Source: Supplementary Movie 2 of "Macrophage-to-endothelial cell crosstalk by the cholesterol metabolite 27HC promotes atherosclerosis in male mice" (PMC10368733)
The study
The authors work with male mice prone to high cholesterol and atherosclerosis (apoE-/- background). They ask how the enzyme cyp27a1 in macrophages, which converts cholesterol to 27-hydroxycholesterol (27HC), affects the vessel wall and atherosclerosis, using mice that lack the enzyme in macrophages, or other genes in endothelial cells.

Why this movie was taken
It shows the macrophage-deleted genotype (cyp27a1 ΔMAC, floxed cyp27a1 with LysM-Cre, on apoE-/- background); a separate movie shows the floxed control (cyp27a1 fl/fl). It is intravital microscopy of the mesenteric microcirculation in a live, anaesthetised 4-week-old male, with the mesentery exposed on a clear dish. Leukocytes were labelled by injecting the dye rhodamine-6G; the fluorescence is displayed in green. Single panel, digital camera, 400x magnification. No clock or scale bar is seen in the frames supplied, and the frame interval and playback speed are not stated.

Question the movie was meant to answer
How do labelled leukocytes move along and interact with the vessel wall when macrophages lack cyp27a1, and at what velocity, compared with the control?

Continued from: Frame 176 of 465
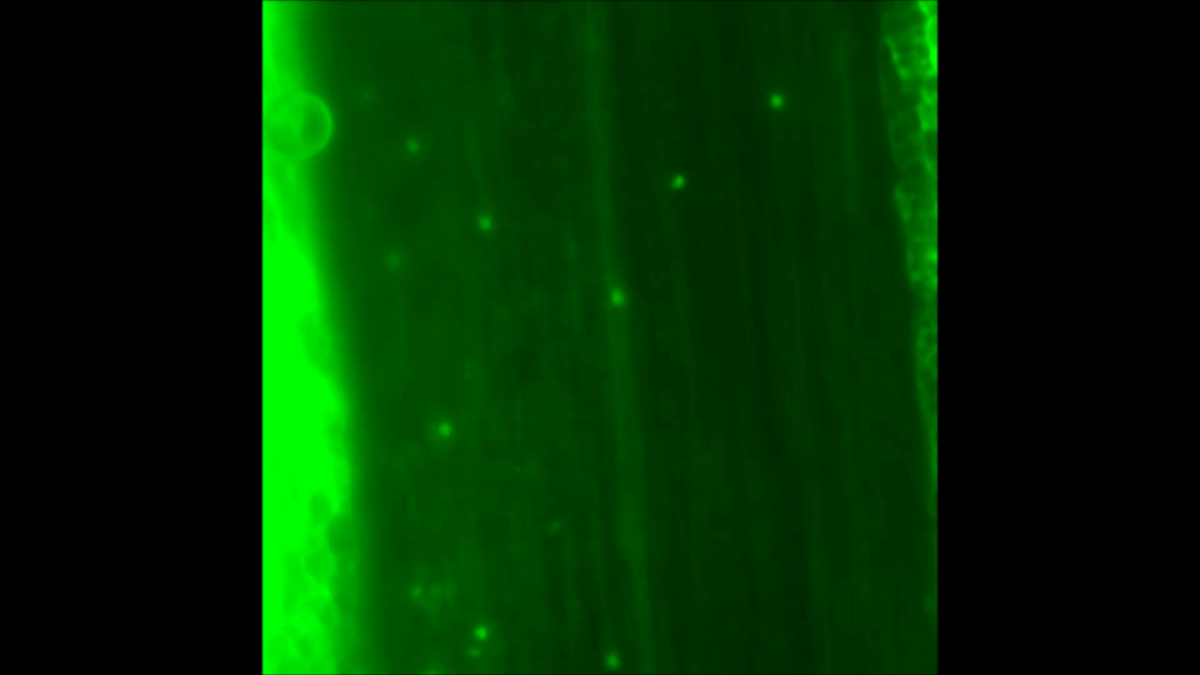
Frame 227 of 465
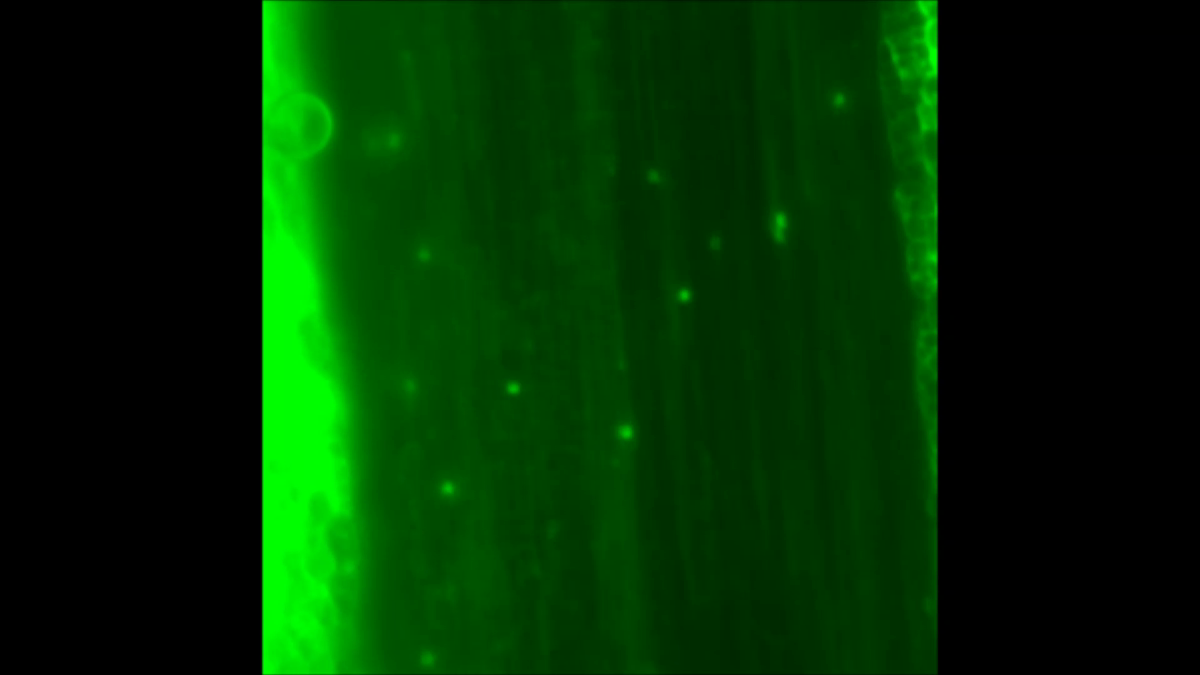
The wall now gains and keeps rolling leukocytes, reversing the net loss of the last stretch: four enter from upstream, and every tracked roller lost leaves at the downstream edge rather than vanishing midway. A dim leukocyte also appears mid-view and creeps onward, probably tethered from the blood, though it may have come into focus. Still fainter bodies, perhaps platelets, appear at two other places and move slowly along.

The surges pass through different cells in turn. One roller darts early, stretching along the flow, and later brakes; two nearer the bright tissue edge surge midway and then slow; three farther across the vessel speed up last, two of them stretching, while the early ones decelerate. Such opposite phases argue against a vessel-wide flow pulse, although local flow could still contribute in the last three. The slowest roller keeps a steady creep throughout. One late accelerator ends two-lobed, perhaps a hop caught mid-exposure or a second cell in contact.

An entrant brakes alongside a dim, slower body, again possibly a stickier patch, and another entrant behind it ends as a long smear, its release apparently just beginning. The fixed dim object remains, and no roller arrests.

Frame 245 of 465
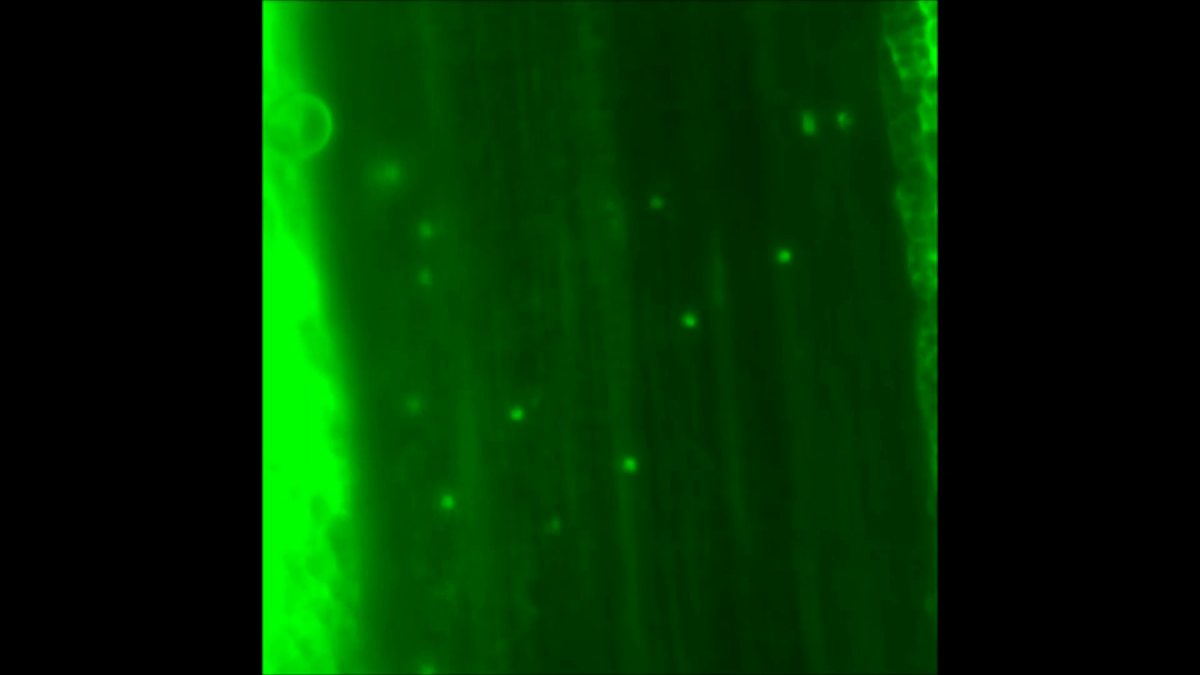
The endothelium now holds most leukocytes at an unusually even pace. Several mid-vessel rollers advance about one and a half to two diameters in small regular steps, and cells beside the bright tissue edge cover about one. Selectin bonds are probably forming and failing in balance, with fairly steady flow.

One recent entrant breaks this pattern with two leaps: it smears forward about five diameters, stops briefly beside the blurred upstream roller, then jumps about four more and brakes to a creep behind another leukocyte. Its bonds probably failed and were replaced twice in quick succession. Across the vessel, another leukocyte enters stretched and rounds up beside a slow roller, so recruitment continues.

The two-lobed leukocyte is a single round cell again and kept an even pace, making a brief second body more likely than the hop I suggested. Small bodies flicker beside other rollers too, perhaps platelets or passing cells.

A dim mid-vessel roller ends as a long smear, either its release beginning or a faster cell streaming past. The fixed dim body brightens without moving downstream, and no roller arrests.

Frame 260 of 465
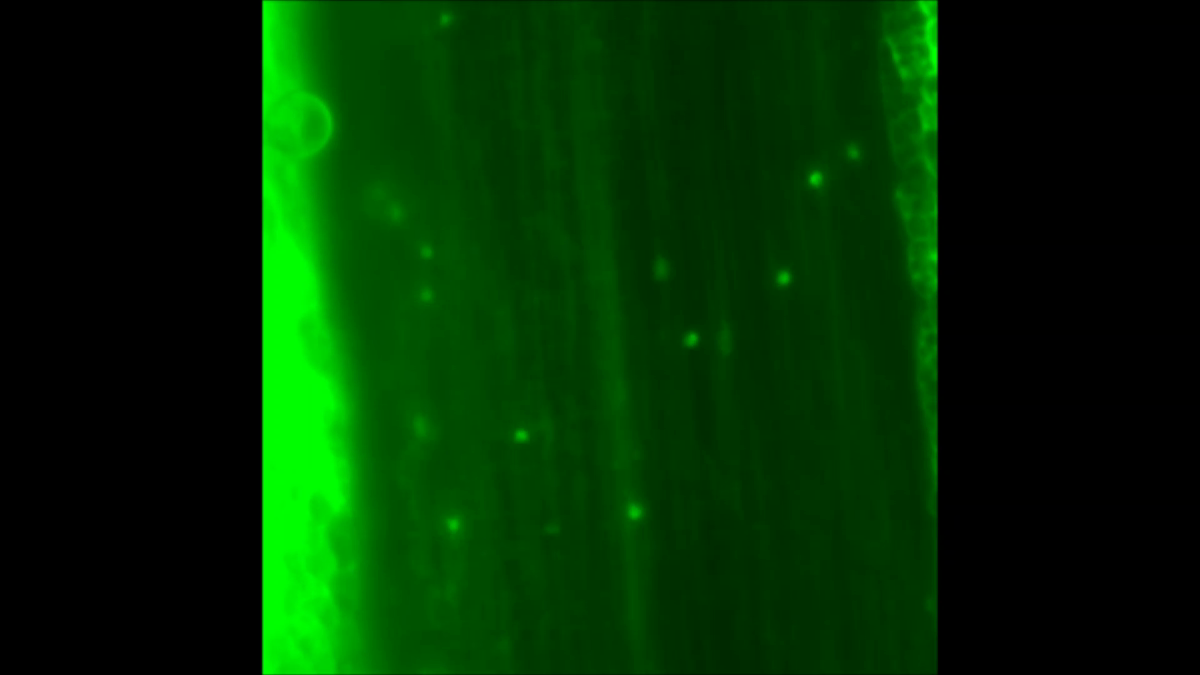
The endothelium mostly holds an even grip, but bonds give way in a few cells at partly staggered times. Most rollers, including those near the bright tissue edge, advance only about one to one and a half diameters. Across the vessel, the inner of two neighbours surges first, briefly two-lobed as it hops about three diameters in total, then brakes while its partner continues more evenly. A downstream mid-vessel roller then stretches, covers nearly three diameters and slows. A third, dim roller starts to surge at the same moment but keeps accelerating and is still moving fast. Several others quicken slightly then, so flow may have helped, but the different endings point to each cell's own bonds.

The long smear I thought might mark a release instead became a compact dim body creeping beside another roller, so it was probably a cell being braked. By contrast, a bright elongated leukocyte appears across the vessel and vanishes leaving only a streak, probably free-flowing or too briefly tethered to roll.

The blurred upstream roller now resolves into two bodies, one leading. One leukocyte enters, one leaves downstream, the fixed body dims in place, and no roller arrests.

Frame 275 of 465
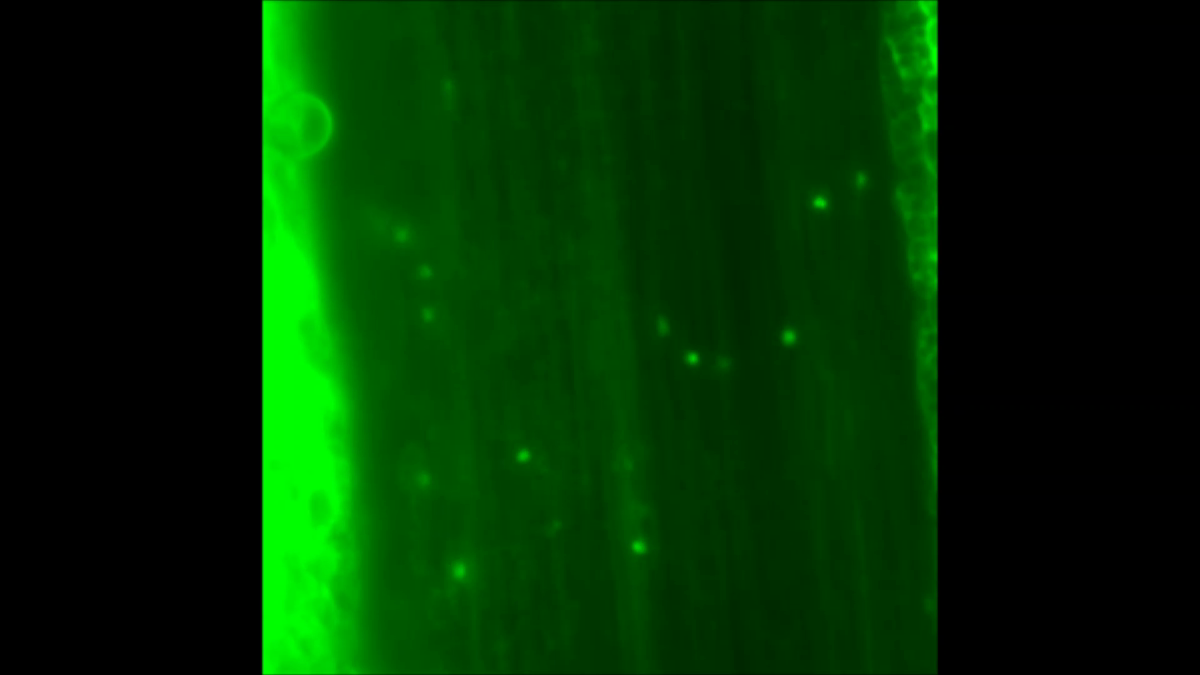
The endothelium keeps every bright roller through this stretch, with no clear entry, exit or arrest. At least six leukocytes spread across the vessel, including those beside the bright tissue edge, each creep about one to one and a half diameters. This shared baseline probably reflects similar shear and selectin bond turnover across the wall, with local bond failures adding surges of three to four diameters.

Those surges are again staggered. A dim roller near the bright tissue edge finishes its run first, rounding up and braking. A leukocyte across the vessel then stretches and lurches as a mid-vessel roller makes a smaller jump. Last, the most downstream cell elongates and springs forward, while the most upstream roller quickens and dims. Slight late speeding in some others leaves room for a small flow contribution.

A small faint body creeps briefly beside a steady roller and disappears, perhaps a platelet or short-lived tether. Two other faint bodies appear mid-view behind the mid-vessel roller and slowly close on it, perhaps weakly tethered cells or platelets. The fixed body still has not moved downstream.

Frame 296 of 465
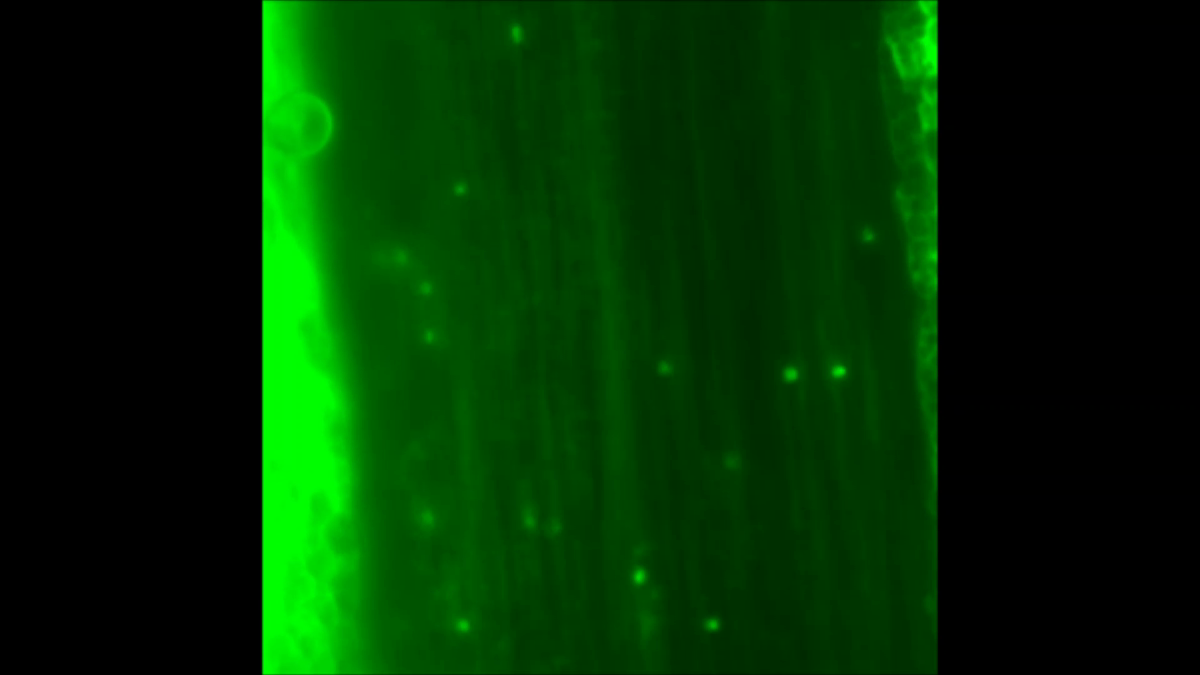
The endothelium now probably recaptures leukocytes that have let go completely. A bright mid-vessel roller vanishes, and a similar cell appears about thirteen diameters downstream, on the line the flow would carry it, then creeps. Later, a bright leukocyte nearer the far tissue edge also disappears; a dim body appears about eight diameters ahead, beside a slow roller, and becomes a bright round cell. The matching lanes favour release, a brief ride in the blood and re-tethering by selectins, although capture of different cells is possible. Midway disappearance in earlier stretches therefore need not mean lasting loss from the wall.

Most other rollers creep about one to three diameters. The most downstream cell brakes after its surge; a dim mid-vessel roller later jumps about four diameters and slows. Last, another stretches and dims as it draws level with the fixed body. A dim body overtakes a slow roller, one leukocyte enters, and none arrests.

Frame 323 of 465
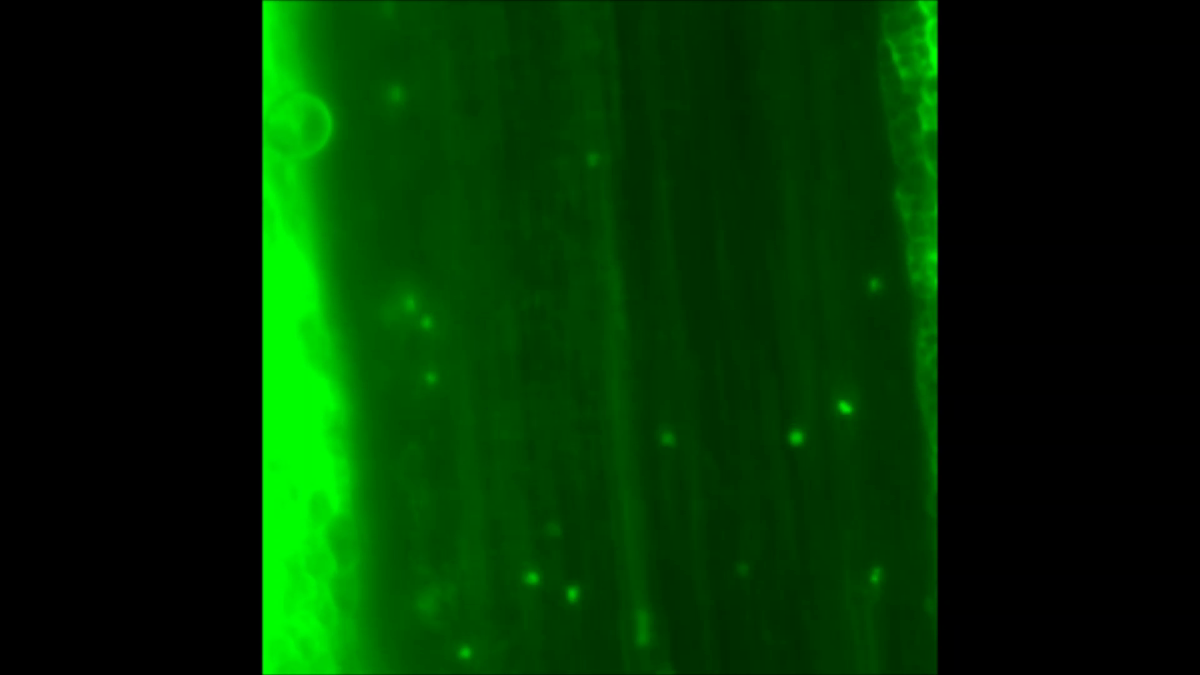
The endothelium again catches fast-moving leukocytes, and one release can now be followed from start to finish. The bright cell just inside the upstream edge fades into a long streak, a second streak continues the same line in the next image, and a stretched cell then rounds up about twenty diameters ahead. Because the streaks join end to end, this is very probably one leukocyte that lost its bonds, rode the flow at about ten diameters per image and was re-tethered. It then leaps about twelve diameters past the fixed body and slows again, but to a roll about four times faster than the creeping cell beside it. Near the far tissue edge, a streak appears mid-view and becomes compact, so it was probably captured from the blood.

A dim roller upstream vanishes without a clear reappearance, and one bright leukocyte leaves downstream; two new rollers appear in the upstream part of the view. The lower mid-vessel roller creeps until it finally stretches and lurches, suggesting bond loss. The rollers' typical pace hardly changes from image to image, so no flow pulse is needed to explain these events. No roller arrests.

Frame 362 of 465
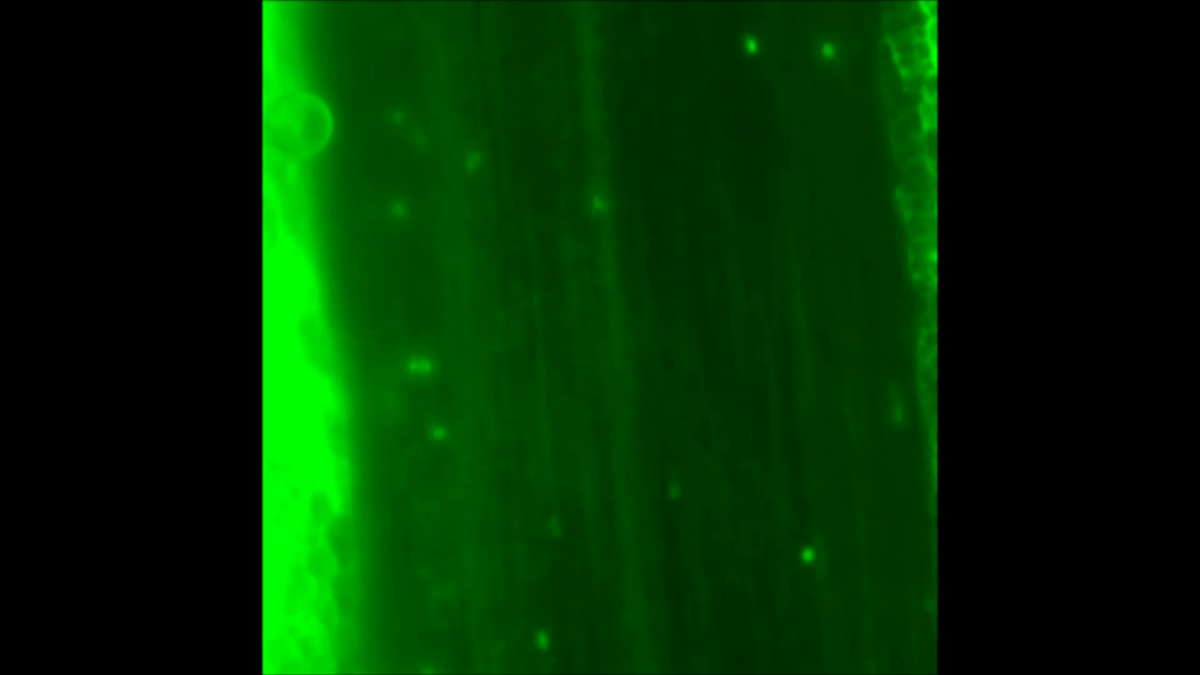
Many rolling leukocytes now speed up together late in the stretch, as rising shear would produce. Rollers near the bright tissue edge, in mid-vessel and across the vessel roughly double their steps, and some lurch and stretch at the end. This gives flow a larger role than I first allowed, although uneven frame timing could mimic it. Bond loss still adds individual timing: one leukocyte across the vessel surges earlier and is slowing as the others quicken, while its bright neighbour vanishes mid-view, probably released.

Near the bright tissue edge, a trailing leukocyte catches a slower one, swings beside it, and the two advance as a pair, perhaps in adhesive contact. Downstream, a blurred cell sharpens and brakes to a creep, consistent with capture or a move into focus.

Five leukocytes enter upstream, roughly replacing those that leave, so recruitment continues. The dim body stays fixed, and no roller arrests.

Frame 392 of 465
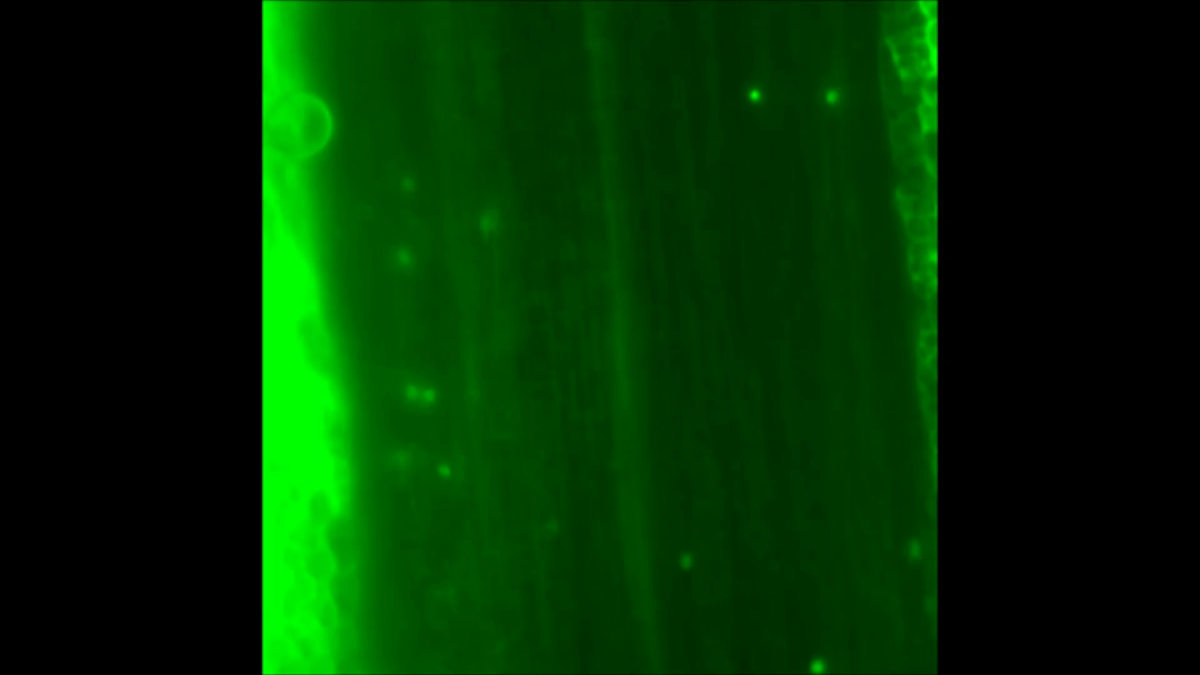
The rollers now share a rhythm but differ greatly in stride. Nearly all take short steps together midway, then quicken, supporting the flow contribution I granted last time, although uneven frame timing could produce the same pause. Bond failure still best explains the individual lurches. A bright leukocyte far downstream stretches, springs about three to four diameters and slows, while the two abreast upstream creep on evenly. A mid-vessel neighbour surges later, and another leukocyte nearer the bright tissue edge lurches and blurs last. The leukocyte near the far tissue edge travels farthest, so its grip is probably weakest.

The side-by-side pair is slowest, covering under two diameters; its members tilt and separate slightly but stay together, consistent with mutual sheltering or adhesion, or a stickier patch.

One mid-vessel roller fades and vanishes without clear recapture, probably released. Rollers leave downstream and no clear entrant replaces them, too briefly to show reduced recruitment. The dim body stays fixed; no roller arrests.

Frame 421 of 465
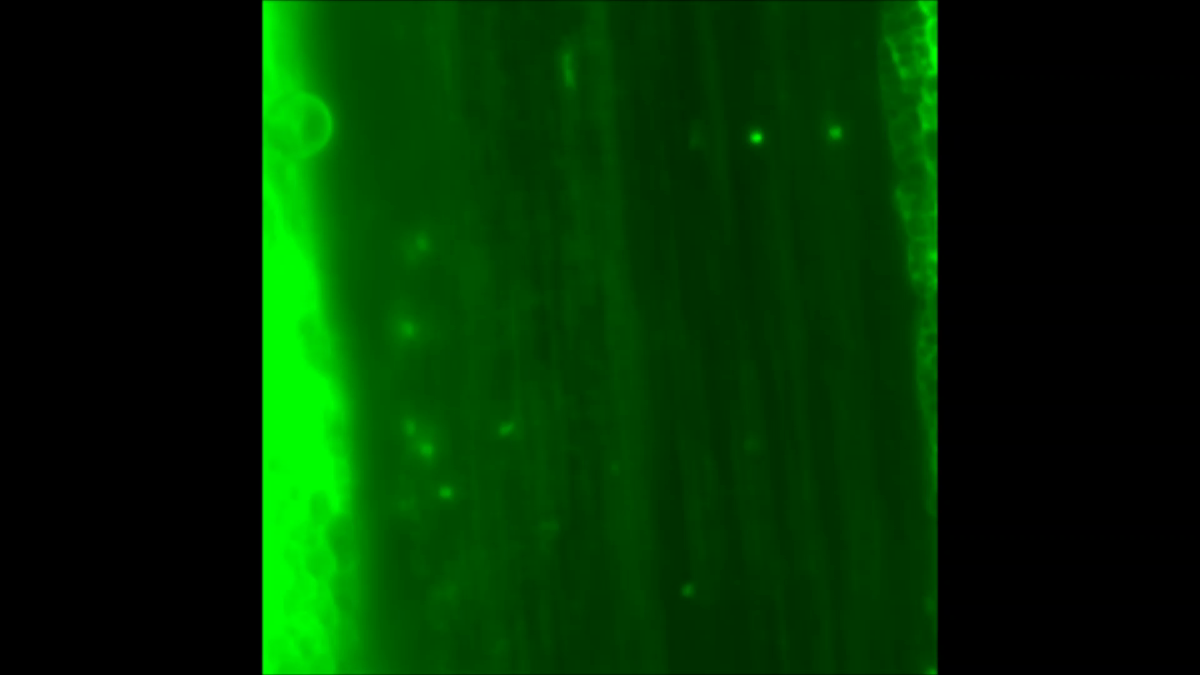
The endothelium probably loses and regains a leukocyte again: a dim mid-vessel roller creeps, disappears, and a similar body appears about ten diameters ahead in the same flow-aligned lane, level with the side-by-side pair, then creeps. Selectin bonds probably failed completely and re-formed downstream, although capture of a different cell is possible.

The pair itself loosens. One member lurches ahead, turning the pair oblique and opening a gap, so any adhesion or sheltering between them is weak and reversible. A roller behind them later jumps about two to three diameters and brakes, while the leukocyte near the far tissue edge surges earlier and slows as it leaves. The two abreast upstream instead quicken and slow together, as shared flow or uneven frame timing would produce.

A leukocyte enters upstream, rounds up, then stretches and accelerates, so recruitment continues. The dim body stays fixed. A smaller, fainter spot appears mid-vessel and hardly moves, perhaps an adherent platelet; no tracked leukocyte arrests.

